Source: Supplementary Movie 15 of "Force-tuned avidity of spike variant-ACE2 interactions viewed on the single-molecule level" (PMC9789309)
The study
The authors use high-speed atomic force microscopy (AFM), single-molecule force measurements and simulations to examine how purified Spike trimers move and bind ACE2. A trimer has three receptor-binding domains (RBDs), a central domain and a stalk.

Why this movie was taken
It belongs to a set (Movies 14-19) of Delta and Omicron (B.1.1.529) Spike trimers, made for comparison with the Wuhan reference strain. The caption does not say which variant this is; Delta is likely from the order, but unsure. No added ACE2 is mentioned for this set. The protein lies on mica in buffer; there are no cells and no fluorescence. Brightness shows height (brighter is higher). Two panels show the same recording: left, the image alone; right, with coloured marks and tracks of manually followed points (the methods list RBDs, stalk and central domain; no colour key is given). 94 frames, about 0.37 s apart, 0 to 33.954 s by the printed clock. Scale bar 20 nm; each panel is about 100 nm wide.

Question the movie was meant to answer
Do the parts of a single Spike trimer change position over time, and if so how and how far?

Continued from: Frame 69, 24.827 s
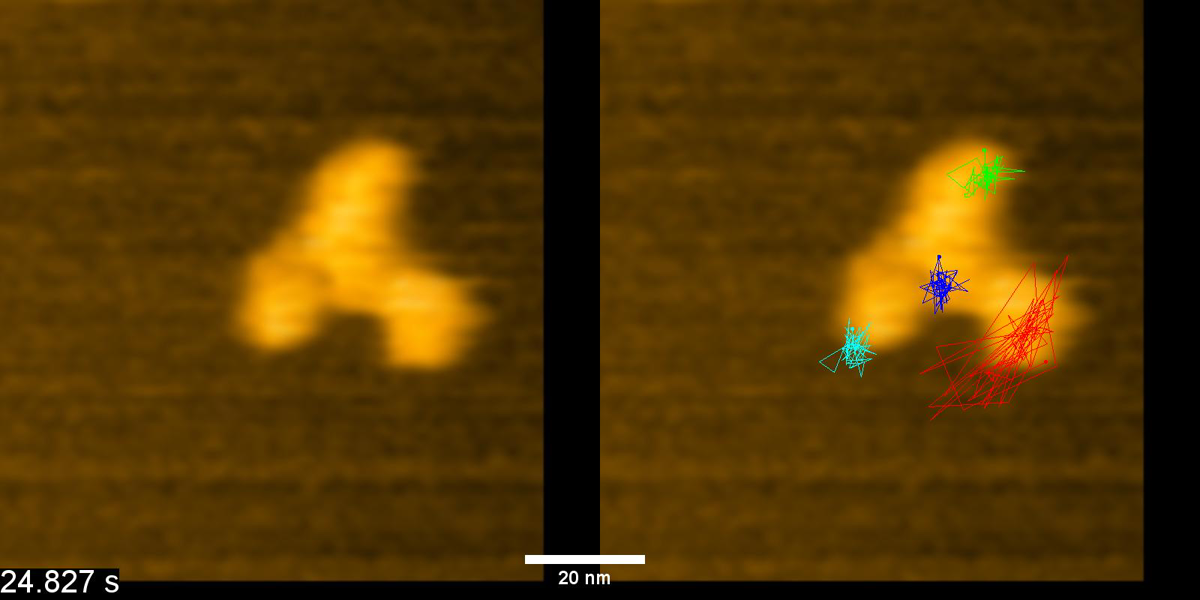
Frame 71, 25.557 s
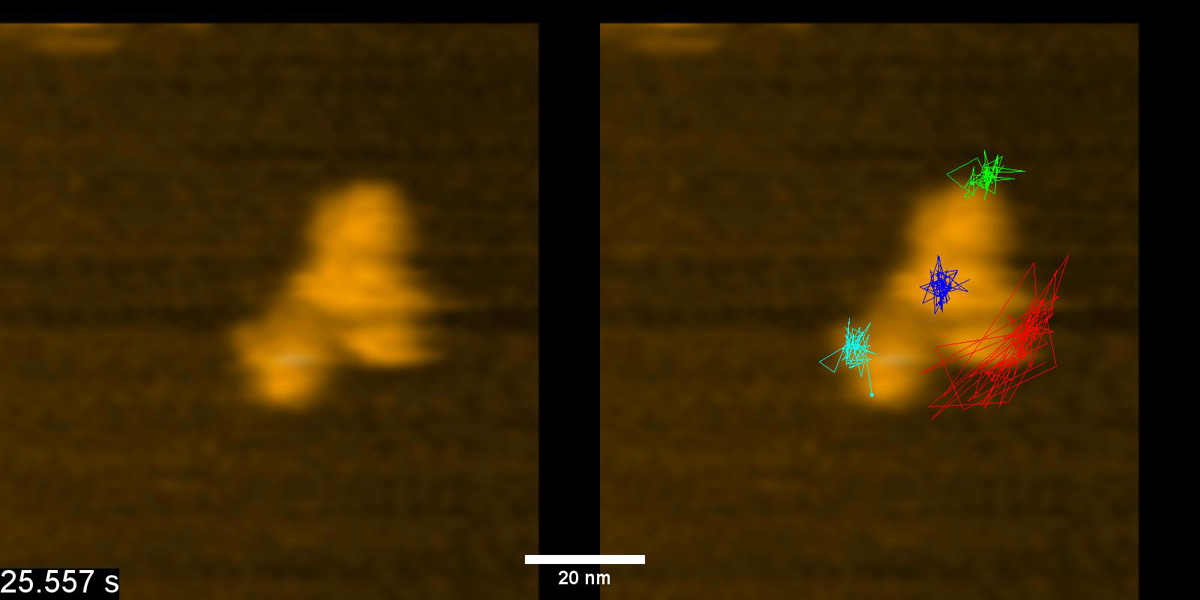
The trimer folds its mobile lobe back in within one scan, while the whole particle slides across the mica. At 25.192 s the cleft is filled by a broad mass joining the two lobes, with a split, ragged outer flank. By 25.557 s a notch parts them again, and the mobile lobe appears as a wedge on the core and a streaked bar separated by a dim band, probably one lobe moving between scan lines or dragged by the tip, as with the earlier sliver.

The low-lying lobe's tracked point leaves its tight cluster by about 8 nm, and the lobe's junction with the core looks dimmer and narrower. This is not mainly a movement of that lobe: over the two scans the longest lobe's tip shifts the same way by about 7 nm, and the trimer's end-to-end length changes by only about 1 nm. Whole-particle movement or imperfect drift correction therefore explains most of the excursion, and the three arms keep their places around the core apart from the mobile one. Slight flexing at the low-lying lobe's base remains possible. The overall dimming includes the mica, so it does not show flattening.

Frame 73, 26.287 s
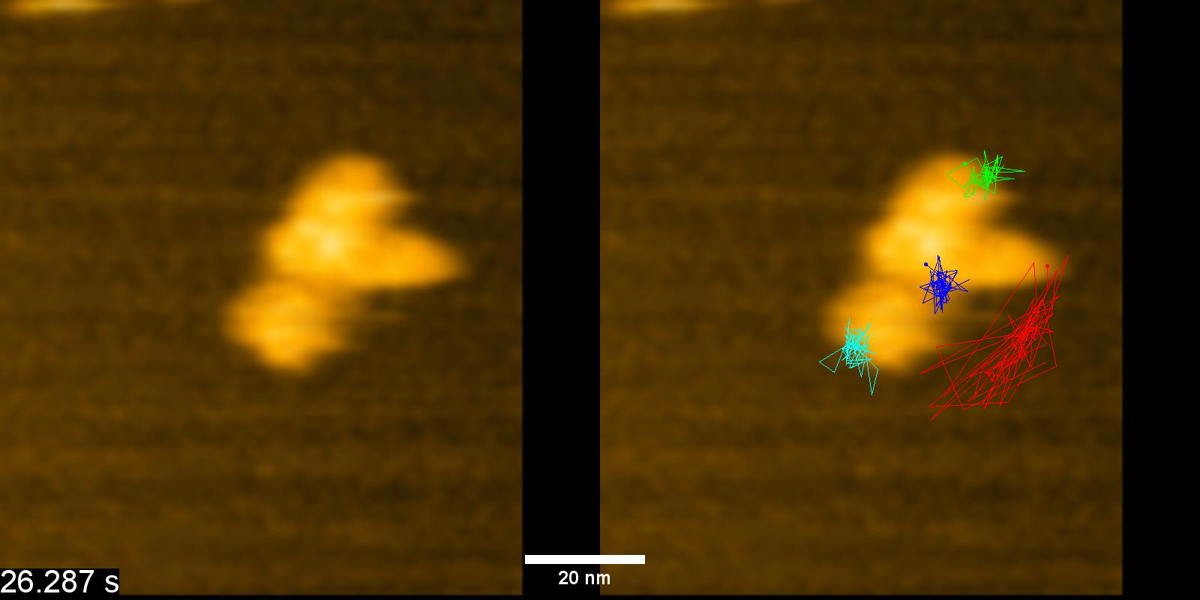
The trimer reopens by swinging its mobile lobe away from the low-lying lobe and toward the longest one. At 25.922 s the lobe is a broad, ragged ridge merged with the core, and by 26.287 s it is a smooth, tapered arm, roughly 40° round from the streaked bar of the last note. Its tracked point lies about 20 nm from the central mark, its usual reach, and the arm joins the core without a gap, so that bar was most likely this lobe caught in motion.

The low-lying lobe's tracked point returns to its cluster while the whole trimer shifts back by roughly 5–6 nm, confirming that its excursion was mostly whole-particle movement or imperfect drift correction. A narrow groove still marks its junction with the core, so some flexing there remains possible.

The core now stands tallest even allowing for the brighter mica, perhaps because the mobile lobe's base overlaps it. Reversible thermal swinging of one S1 arm still fits.

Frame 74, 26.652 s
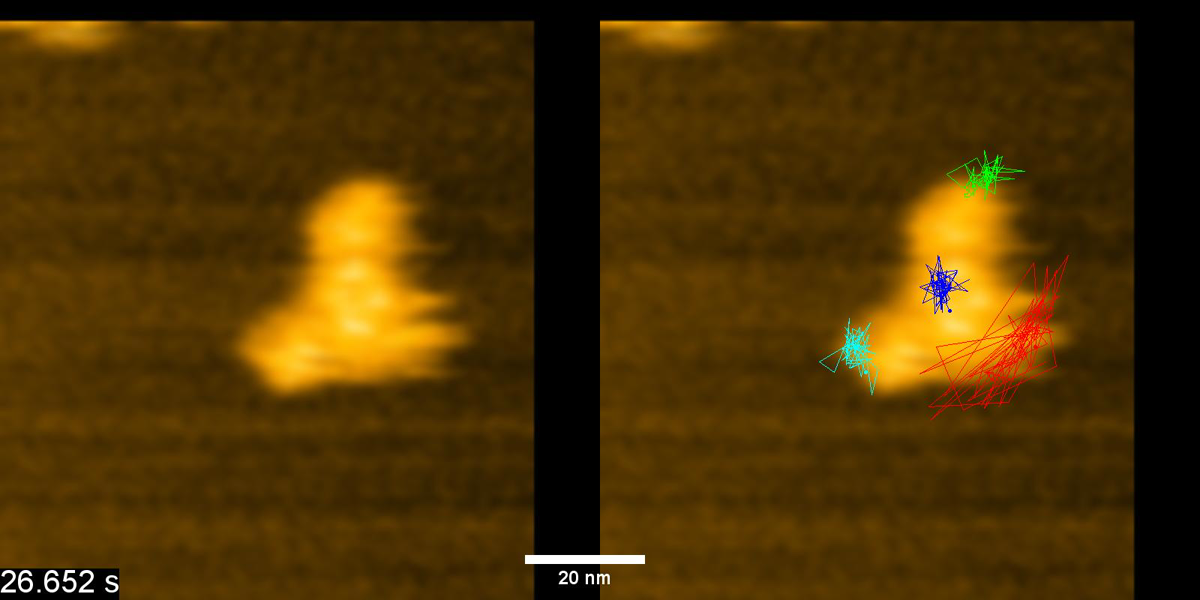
The trimer packs its mobile lobe back against the low-lying lobe within one scan. The smooth, tapered arm has become a broad mass that fills the cleft between them. Its tracked point swings roughly 20° around the central mark and draws in from about 20 to 16 nm, so the lobe has folded inward as well as pivoted.

The mass ends in three finger-like spurs, probably because the lobe moved between scan lines some 20 ms apart. Fainter spurs on the same flank of the longest lobe suggest that tip lag or drag contributes, so the spurs are not separate domains.

The groove at the low-lying lobe's base is now bridged. It probably showed only because the mobile lobe had swung away, which further weakens the case for a second flexible joint. The other lobes keep their spacing and move with the field, so the core remains a stable hub for reversible, probably thermal, motion of one S1 arm.

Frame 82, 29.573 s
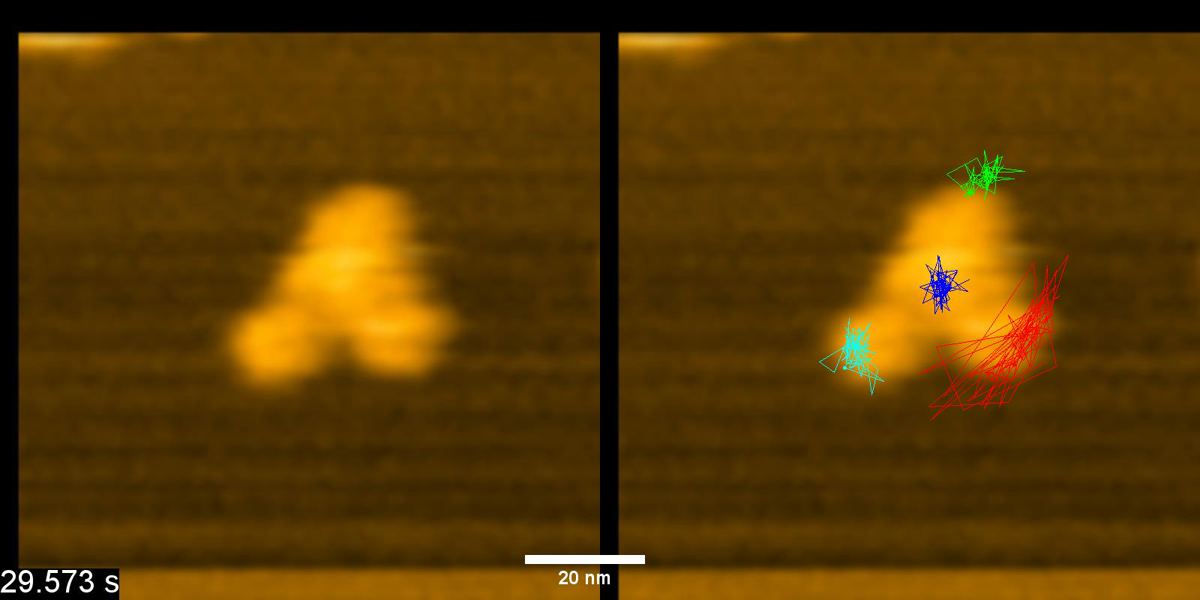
The trimer reopens and ends with three similar, smooth-edged lobes around an intact core. By 27.017 s its mobile lobe has left the low-lying lobe and lies as a wedge against the core, then stands outward at 27.382 s. At 27.748 s it is reduced to a ragged flank with a thin spur reaching about 23 nm from the core, probably the lobe caught on a few scan lines or tip drag.

The lobe then reappears as a blunt arm at 28.113 s, turns toward the low-lying lobe by 28.478 s, back by 28.843 s, and toward it again by 29.573 s. These orientations span roughly 40°, so the lobe wanders back and forth, as thermal motion on a flexible tether would predict, without settling into one state.

The rounded shape now resembles the low-lying lobe in size and height, as expected if both are S1 arms, though tip broadening limits this. The groove at the low-lying lobe's base returns at 27.017 and 29.208 s, consistent with the mobile lobe masking it when packed.

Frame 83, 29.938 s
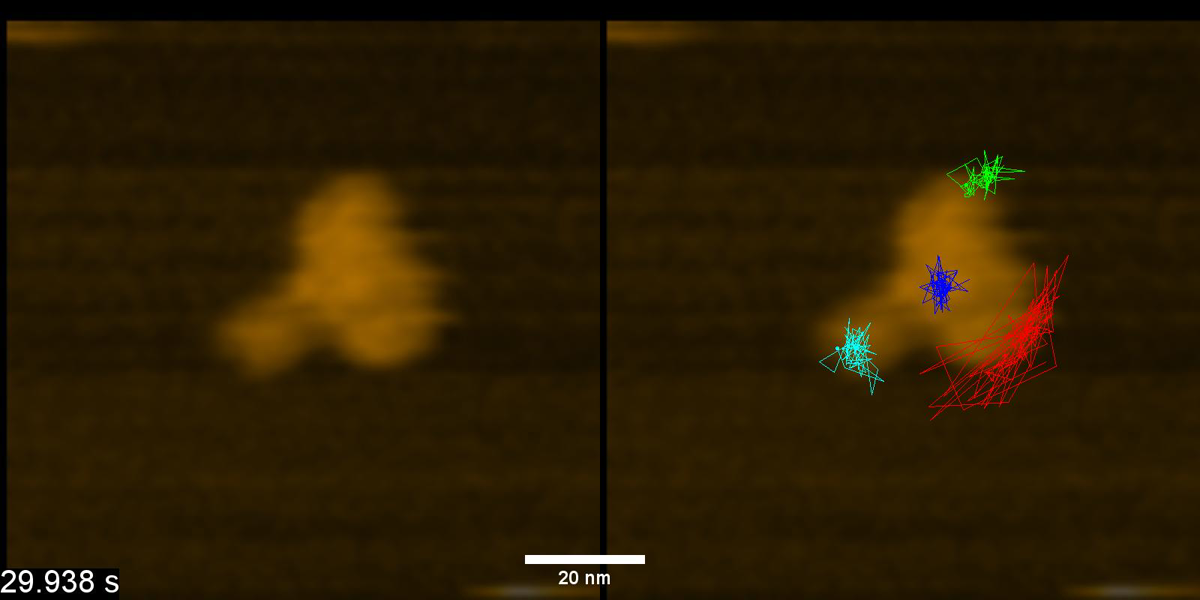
The trimer keeps its open, three-lobed arrangement for a second scan, so the mobile lobe has probably paused briefly near the low-lying lobe. The cleft between them persists, and once the roughly 2 nm shift shared with the field is removed, the mobile lobe's centre moves only about 1 nm. That is small beside its earlier swings and within the flicker between scans.

The mobile lobe is rounder, and its flank toward the longest lobe has filled in, with two thin spurs projecting. The lobe's base probably still jitters between scan lines while the rest stays put, though tip lag or drag could produce the same spurs. The low-lying lobe now looks slightly lower than the mobile lobe on the same scan lines, consistent with a changeable posture, but one scan cannot establish a tilt. The general dimming includes the mica, so the protein has not flattened. Repetition of this globular form fits an S1 arm.

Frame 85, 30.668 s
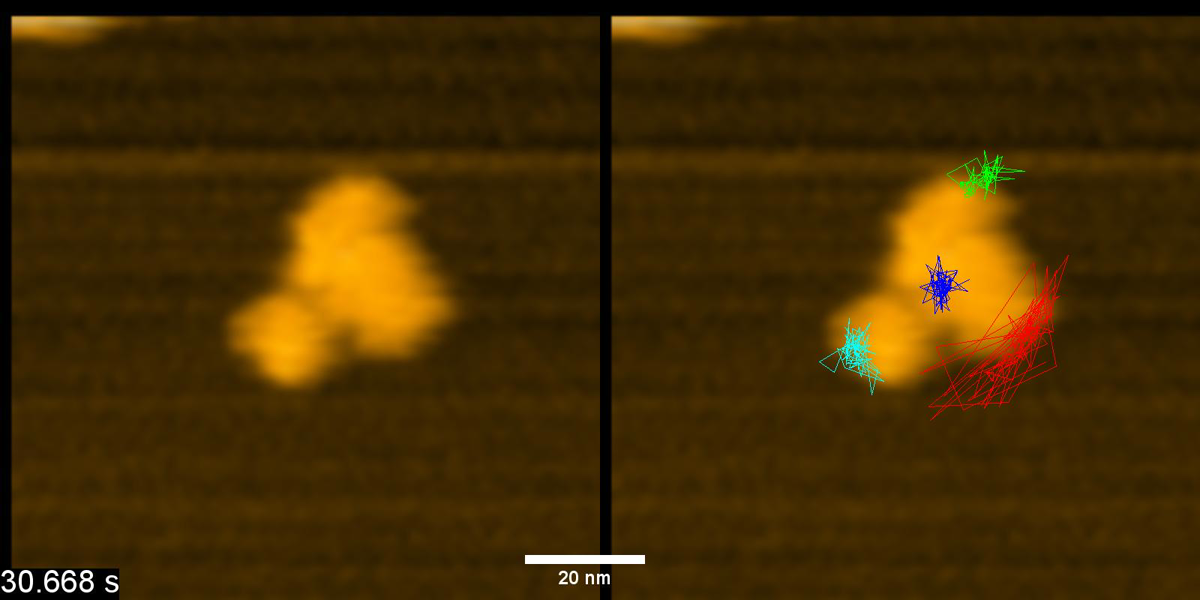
The trimer now changes at its low-lying lobe more than at its mobile one. At 30.303 s the low-lying lobe broadens into a two-part outline and the cleft beside it shrinks. By 30.668 s it is a rounded lobe about 17 nm across, set off by a groove at its base, and its lower end has shifted roughly 4 nm toward the mobile lobe while the longest lobe's tip barely moves. Whole-particle movement cannot explain that difference. However, the lobe had lain in about this place at 29.208 s and swung outward only at 29.573–29.938 s, so it is returning rather than taking up a new position. This points to a small, reversible flexing of a second arm, although tip-induced distortion remains possible. The lobe also looks about as tall as the core within this scan, supporting a changeable posture.

The mobile lobe, meanwhile, broadens into a wedge on the core and turns perhaps 20° toward the longest lobe, so its pause was short. Both movements fit thermal flexing of loosely held S1 arms around an intact core, one far more mobile than the other. No RBD "up" state can be read.

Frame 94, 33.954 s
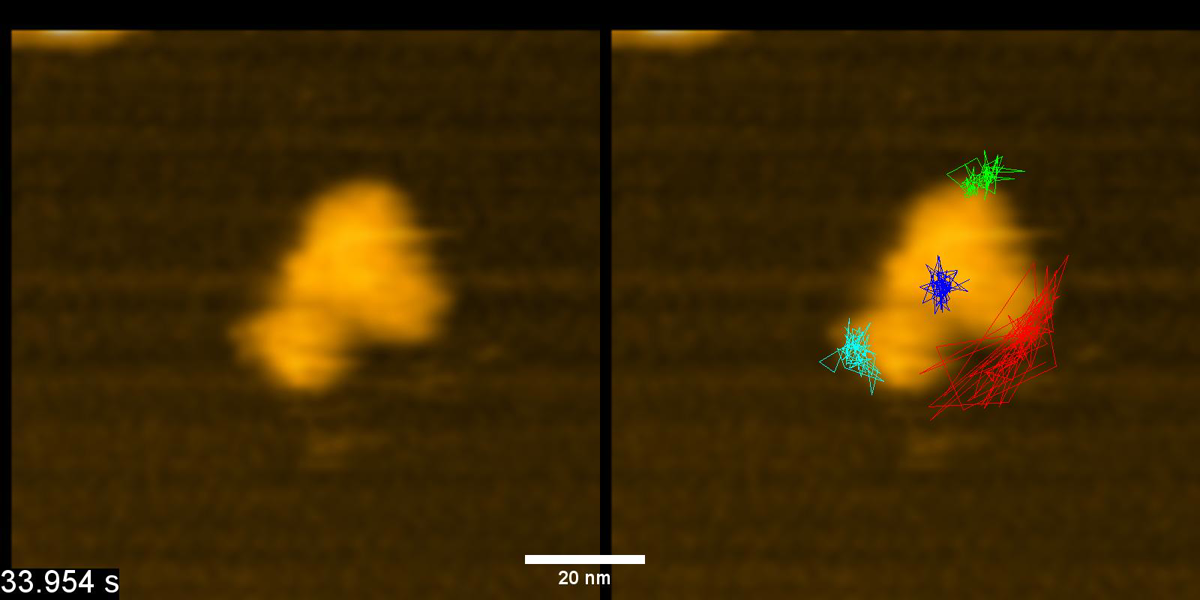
The trimer ends in its quietest stretch, with three lobes still joined to one core. The mobile lobe stays a short wedge beside the core for about three seconds, without the wide swings seen earlier; its tracked direction now scatters by about 11°, against roughly 30° between 6 and 22 s. Its notch beside the low-lying lobe nearly fills at 33.589 s and is open again by 33.954 s, while spurs on its flank and the longest lobe's suggest residual jitter or tip drag. Faint flecks about 10 nm beyond the low-lying lobe are too low to be a lost lobe; they may be loose material or a brief tip contact.

The low-lying lobe wanders by only a few nanometres. It now stands about as tall as the longest lobe, compared with roughly four-fifths of it before about 22 s, so its posture, rather than its place, has changed lastingly, perhaps through altered contact with the mica.

Overall, the mobile lobe's track spans about 35 nm, the others about 10–14 nm, partly drift. One flexible S1 arm, probably thermally driven, dominates the motion; whether any RBD is "up" or "down" remains unresolved.

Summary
A Spike trimer combines a shared core with RBD-bearing S1 arms and a flexible stalk. Here, with no ACE2 mentioned, one trimer on mica keeps its core intact while one arm, most likely an S1 arm carrying an RBD, moves repeatedly, probably by thermal motion, with some help or distortion from the tip. It starts with three splayed lobes (0 s). The mobile lobe pivots by 1.825 s and makes its widest swings at 7.302–8.032 s. It then alternates between outward and packed positions: packed against its neighbour at 8.397 s, swung past it at 9.863 s, outward at 10.223 s, packed at 11.683 s. Apparently separate slivers at 20.081–20.446 s were probably this lobe caught in motion, since none remains at 20.811 s. It is slim and outward at 22.271 s, makes its last deep swing at 24.462 s and is packed again at 26.652 s. The longest lobe briefly changes shape at 4–6 s, and the low-lying lobe stands taller from about 22 s. The trimer ends quieter, still three-lobed (33.954 s). Motion is reversible, without lasting opening or detachment.

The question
The movie answers this partly. Parts of the trimer clearly change position, and unequally. The mobile lobe's track covers about 35 nm corner to corner, mostly by swinging around the core at about 12–25 nm. The other tracked points stay within about 10–14 nm, including whole-particle drift. Frames at 0, 8.397, 9.863, 22.271 and 26.652 s show this best. The largest single steps (27–29 nm, 7.302–8.032 s) are less certain, because the lobe may move during a scan and points were followed by hand. The lobe's identity is inferred: three outer points around a centre, at 17–20 nm, match RBD arms of stalk-up Spikes on mica, which also move in arcs (PMC13528683). The movie cannot show RBD "up" or "down", or establish a variant difference from one particle.

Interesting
1. One lobe moves far more than the others, although the protomers are chemically identical. It is probably the S1 arm least held by the mica: in two neighbouring recordings of the set, two arms sweep wide arcs and one stays comparatively confined, so the number of free arms differs between particles. The asymmetry is clear; its cause is not. Test with RBD-specific nanobodies, stalk-deleted or S1-locked trimers, and other surfaces.

2. The mobile lobe revisits packed and outward positions, sometimes pausing for about a second. Weak contacts between arms could create shallow energy minima. Confidence is low to moderate, because intermediates are common and packing may be chance. Test with dwell times from many trimers, faster scans, varied tip force and interface mutants.

3. The low-lying lobe rises from about four-fifths of the longest lobe's displayed height to about equal from around 22 s, and the mobile lobe's swings narrow soon afterwards, its directional scatter falling from about 30° to 11°. The arms might be coupled, or adhesion to mica may have changed. Confidence is low: this happened once, the mobile lobe was also calmer in the first seconds, and displayed brightness is only a guide to height. Test by cross-correlating arm motions and heights in many longer recordings, with crosslinked controls.

